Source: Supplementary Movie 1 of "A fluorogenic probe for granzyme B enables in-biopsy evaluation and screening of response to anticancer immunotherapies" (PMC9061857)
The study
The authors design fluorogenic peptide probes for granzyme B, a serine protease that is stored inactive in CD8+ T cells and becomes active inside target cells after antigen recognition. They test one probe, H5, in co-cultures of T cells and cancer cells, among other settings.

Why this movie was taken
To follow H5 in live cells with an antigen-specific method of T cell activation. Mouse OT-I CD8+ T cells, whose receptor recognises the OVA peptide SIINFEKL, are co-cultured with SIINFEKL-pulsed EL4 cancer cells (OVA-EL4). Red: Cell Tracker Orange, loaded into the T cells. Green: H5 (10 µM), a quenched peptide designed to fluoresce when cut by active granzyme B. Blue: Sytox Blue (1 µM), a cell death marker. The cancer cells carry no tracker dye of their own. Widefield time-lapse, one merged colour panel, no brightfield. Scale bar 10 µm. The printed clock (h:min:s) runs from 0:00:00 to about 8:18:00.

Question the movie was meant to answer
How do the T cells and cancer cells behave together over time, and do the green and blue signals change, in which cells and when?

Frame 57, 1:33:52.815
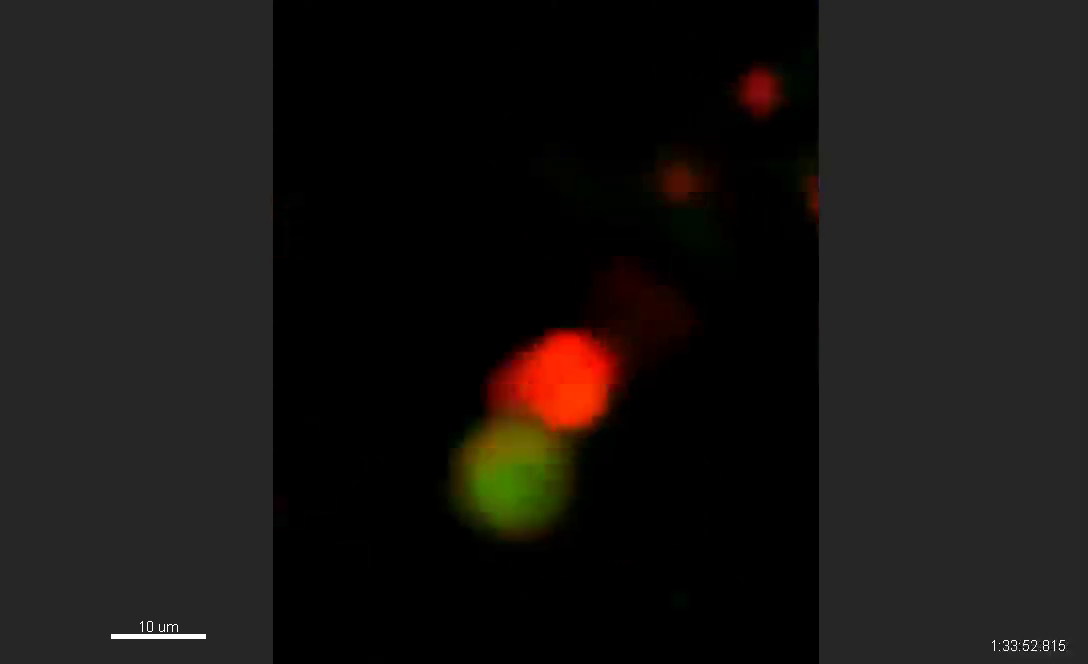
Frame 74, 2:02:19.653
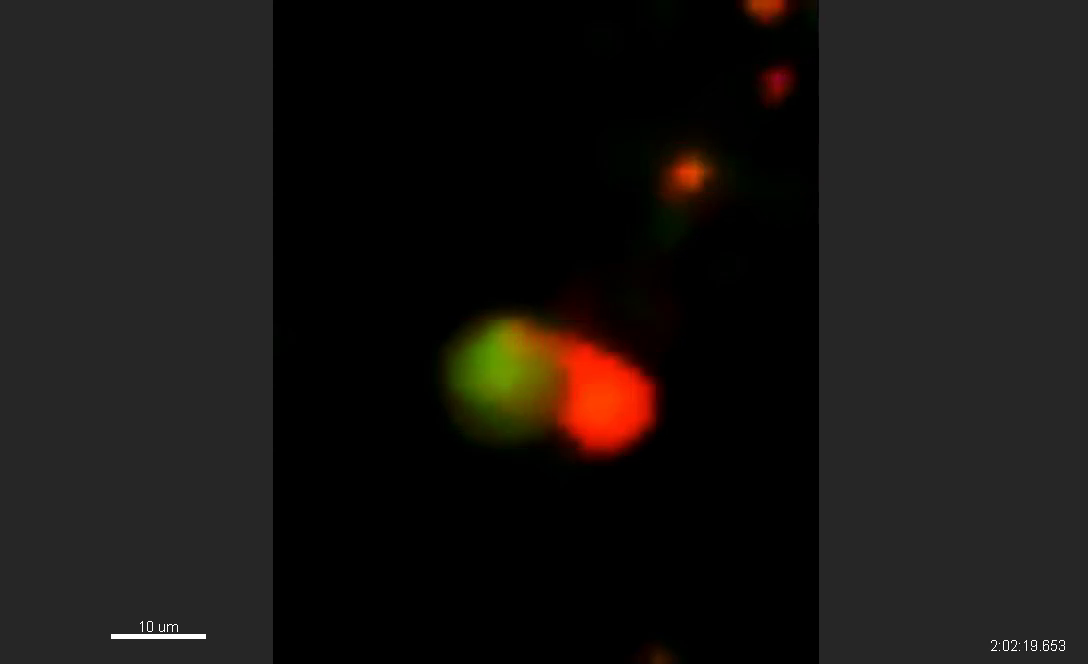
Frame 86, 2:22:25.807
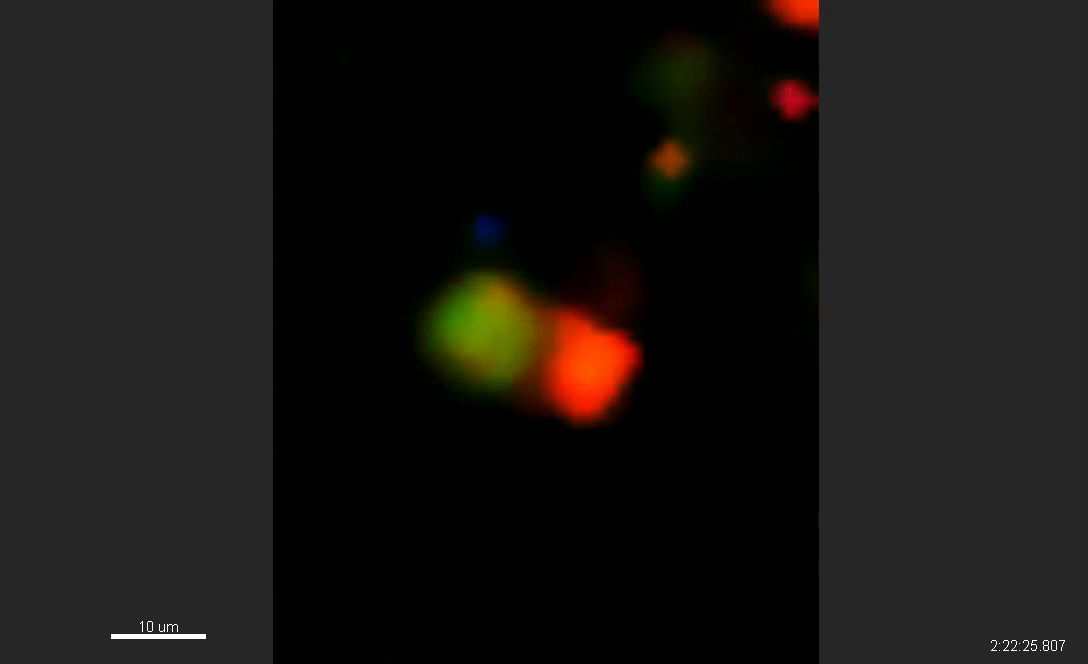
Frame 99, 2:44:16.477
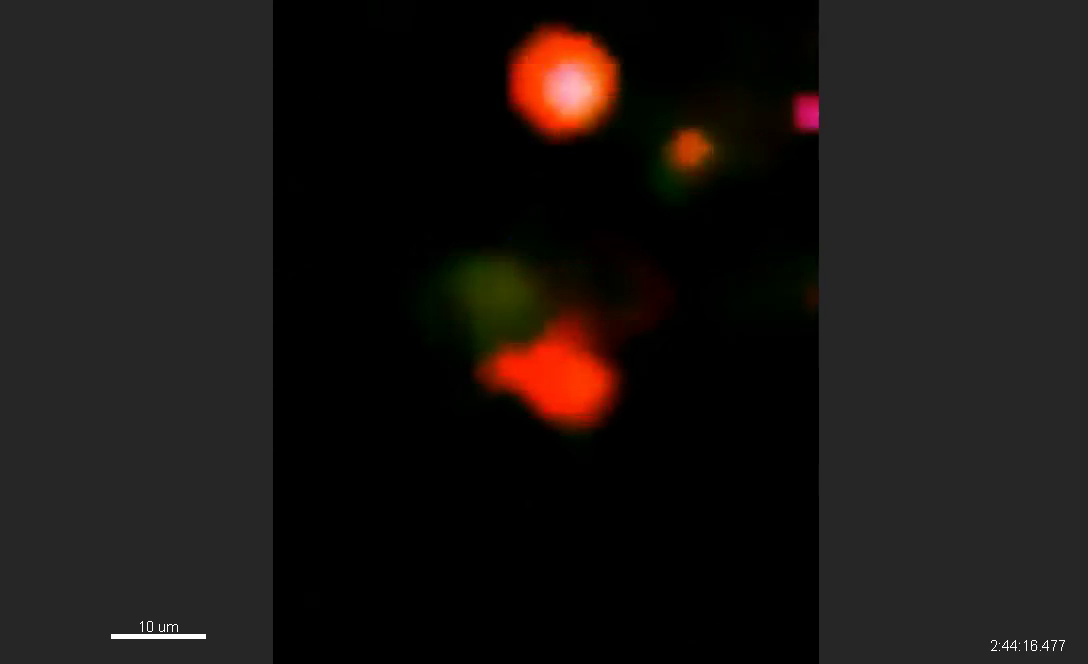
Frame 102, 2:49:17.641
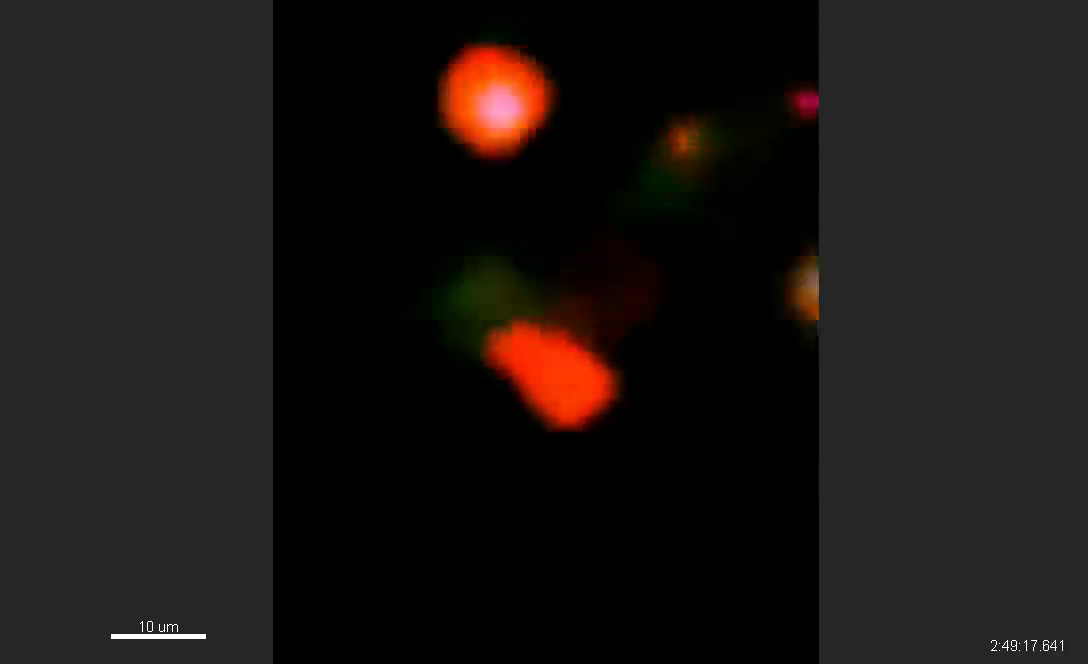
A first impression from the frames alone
About two and a half hours between sustained H5 gain and first Sytox Blue in the probable target, with a smooth outline for most of it. Frames: H5 nearly doubles through the whole cell at about 1:25 and stays high until about 2:42. The cell is still round, about 12 µm wide and Sytox-negative near 3:36. A smaller H5-positive body in its place shows Sytox from about 4:03. Established: membrane failure can lag granzyme B entry, but caspase activation and blebbing usually come much sooner. Inference: this could be a slow death, several sublethal hits that add up, granzyme B inhibition in the target, or H5 signal that does not report a lethal hit. Focus swings, tracker overlap and the dim interval from 3:39 to 4:03 limit both timing and identity.

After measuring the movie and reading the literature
Probe-bright target stays sealed for hours, then dies
In the one cell that can be timed, a probable cancer cell beside a killer T cell glows with the granzyme B probe for at least three hours with its membrane sealed, then shrinks and takes up the death dye within minutes; the paper already shows this cell and this order, and the brightness jump at 1:25 is not the true start.

A killer T cell that injects granzyme B may leave its target's membrane sealed for some time. The first reader saw a probable EL4 target brighten in H5 at 1:25 and take up Sytox near 4:03. This rests on 1 of 1 cell that can be timed.

The cause cannot be tested here: there is no unpulsed, inhibitor or perforin-deficient movie, no caspase readout and no raw z data. One test went against my first reading, that the 1:25 jump is a refocus. Edge slope, other bodies and T-cell sharpness do not change there, while the target's integrated green doubles. A real H5 gain at 1:25 therefore stays open.

The Sytox end is sound. In bright frames blue is near zero (B/G about 0.02) up to 3:37, and the same mask gives 0.70 after frame 152. A blue patch appears at 4:03, and B/G climbs from 0.05 at 4:06 to 0.95 at 4:16. Diameter falls from about 11 um to 8-9 um by 3:54-4:04 and 7 um by 4:13. Shrinkage before or with membrane failure fits apoptosis followed by lysis (inference); the dim stretch from 3:37 to 4:03 blurs the order.

The H5 end is weak. The target is faintly green at frame 1 and as bright at 0:55-1:00 as after 1:25, then fades and recovers. Red rises with it (r = 0.98). After 2:43, integrated green falls eightfold and returns repeatedly within half an hour; cleaved dye should not do that, so brightness cannot be read as dose. The sealed H5-positive state lasted about three hours from the 0:55 peak, or four if the faint green at frame 1 is cleaved probe.

The paper already has this. Fig. 2e shows the same cell, 'GzmB release' at 2 h and 'dead cell-1' at 4 h; Fig. 2f plots H5+ Sytox- cells peaking at 2 h and double-positives rising over 3-6 h. The text says H5 preceded Sytox, though its 'silent' start fits poorly with green at t=0.

Published lags vary: 1.8 +/- 1.5 h for OT-I on fibroblast targets, under 25 min quoted for leukocyte targets, separate apoptosis and lysis phases, minutes with a granzyme reporter in HeLa. Movie 2 has no Sytox and lasts 24 min. A second target shows blue within 7 min of coming into view, but its history is unseen, so no general long lag can be claimed.

Verdict: a real delay, an unreliable start time, one cell, already shown by the authors.

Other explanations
1. Real second granzyme pulse at 1:25 (0.4). For: integrated green doubles in one frame, edge slope and other bodies unchanged, diameter 9.0 to 10.1 um. Against: red doubles too; the earlier peak was equal; large reversible swings later.
2. Cumulative sublethal hits (0.2; can overlap with the best explanation). For: long contact, OT-I precedent. Against: no pore or calcium readout; one T cell mainly attached.
3. Granzyme B inhibition in the target, or H5 not reporting a lethal hit (0.15). For: green from frame 1. Against: nothing here separates it.
4. Different cell at 4:03 (0.1). For: gaps and smaller size. Against: same place beside the T cell at each return, graded shrinkage, green throughout.
5. Sytox missed (0.05 before 3:37; possible for minutes in 3:37-4:03).

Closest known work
Nearest: PMC9061857 (source, opened): same cell, same order, similar lag at population level. New here: only the single-cell timing limits and the shrinkage.
PMC8410835 (passages opened): OT-I on MEC-1/OVA, binding to death 1.8 +/- 1.5 h, against <5-25 min quoted for leukocyte-lineage targets; additive sublethal hits. Same: OT-I, hours. Differs: fibroblast/melanoma targets, apoptosis endpoint, no granzyme reporter. EL4 is a leukocyte line, so hours is slow by that yardstick, but Sytox is a later endpoint.
PMC9043813 (passages opened): human CD8 on NALM6; synapse to caspase median 10 or 55 min, then an apoptotic latency before lysis. Differs: human, caspase reporter.
PMC6092488 (passages opened): NK92 on HeLa; caspase-3 about 6 min after granzyme B and about 10 min before death. Counts against hours being usual; genetic reporter.
PMC5814191 (passages opened): OT-I on SIINFEKL keratinocytes with a lag.
PMC7386628 (search abstract only): delayed multiple-hit killing model.

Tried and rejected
Whole-field refocus as the cause of the 1:25 step: tested and not supported (edge slope, other bodies, T-cell sharpness unchanged; integrated green doubles). Missed Sytox before 3:37: rejected, B/G is near 0.02 in bright frames. Repeated frames: none. Second target ('cancer cell-2'): unusable for timing; it comes into view about 5:53, already green, blue appears within about 7 min (frame 216), vanishes, and returns at frame 230, with a red body on top. If real, that short interval would speak against a long lag being general. Movie 2: no Sytox, 24 min, green in the circle also drops and returns.

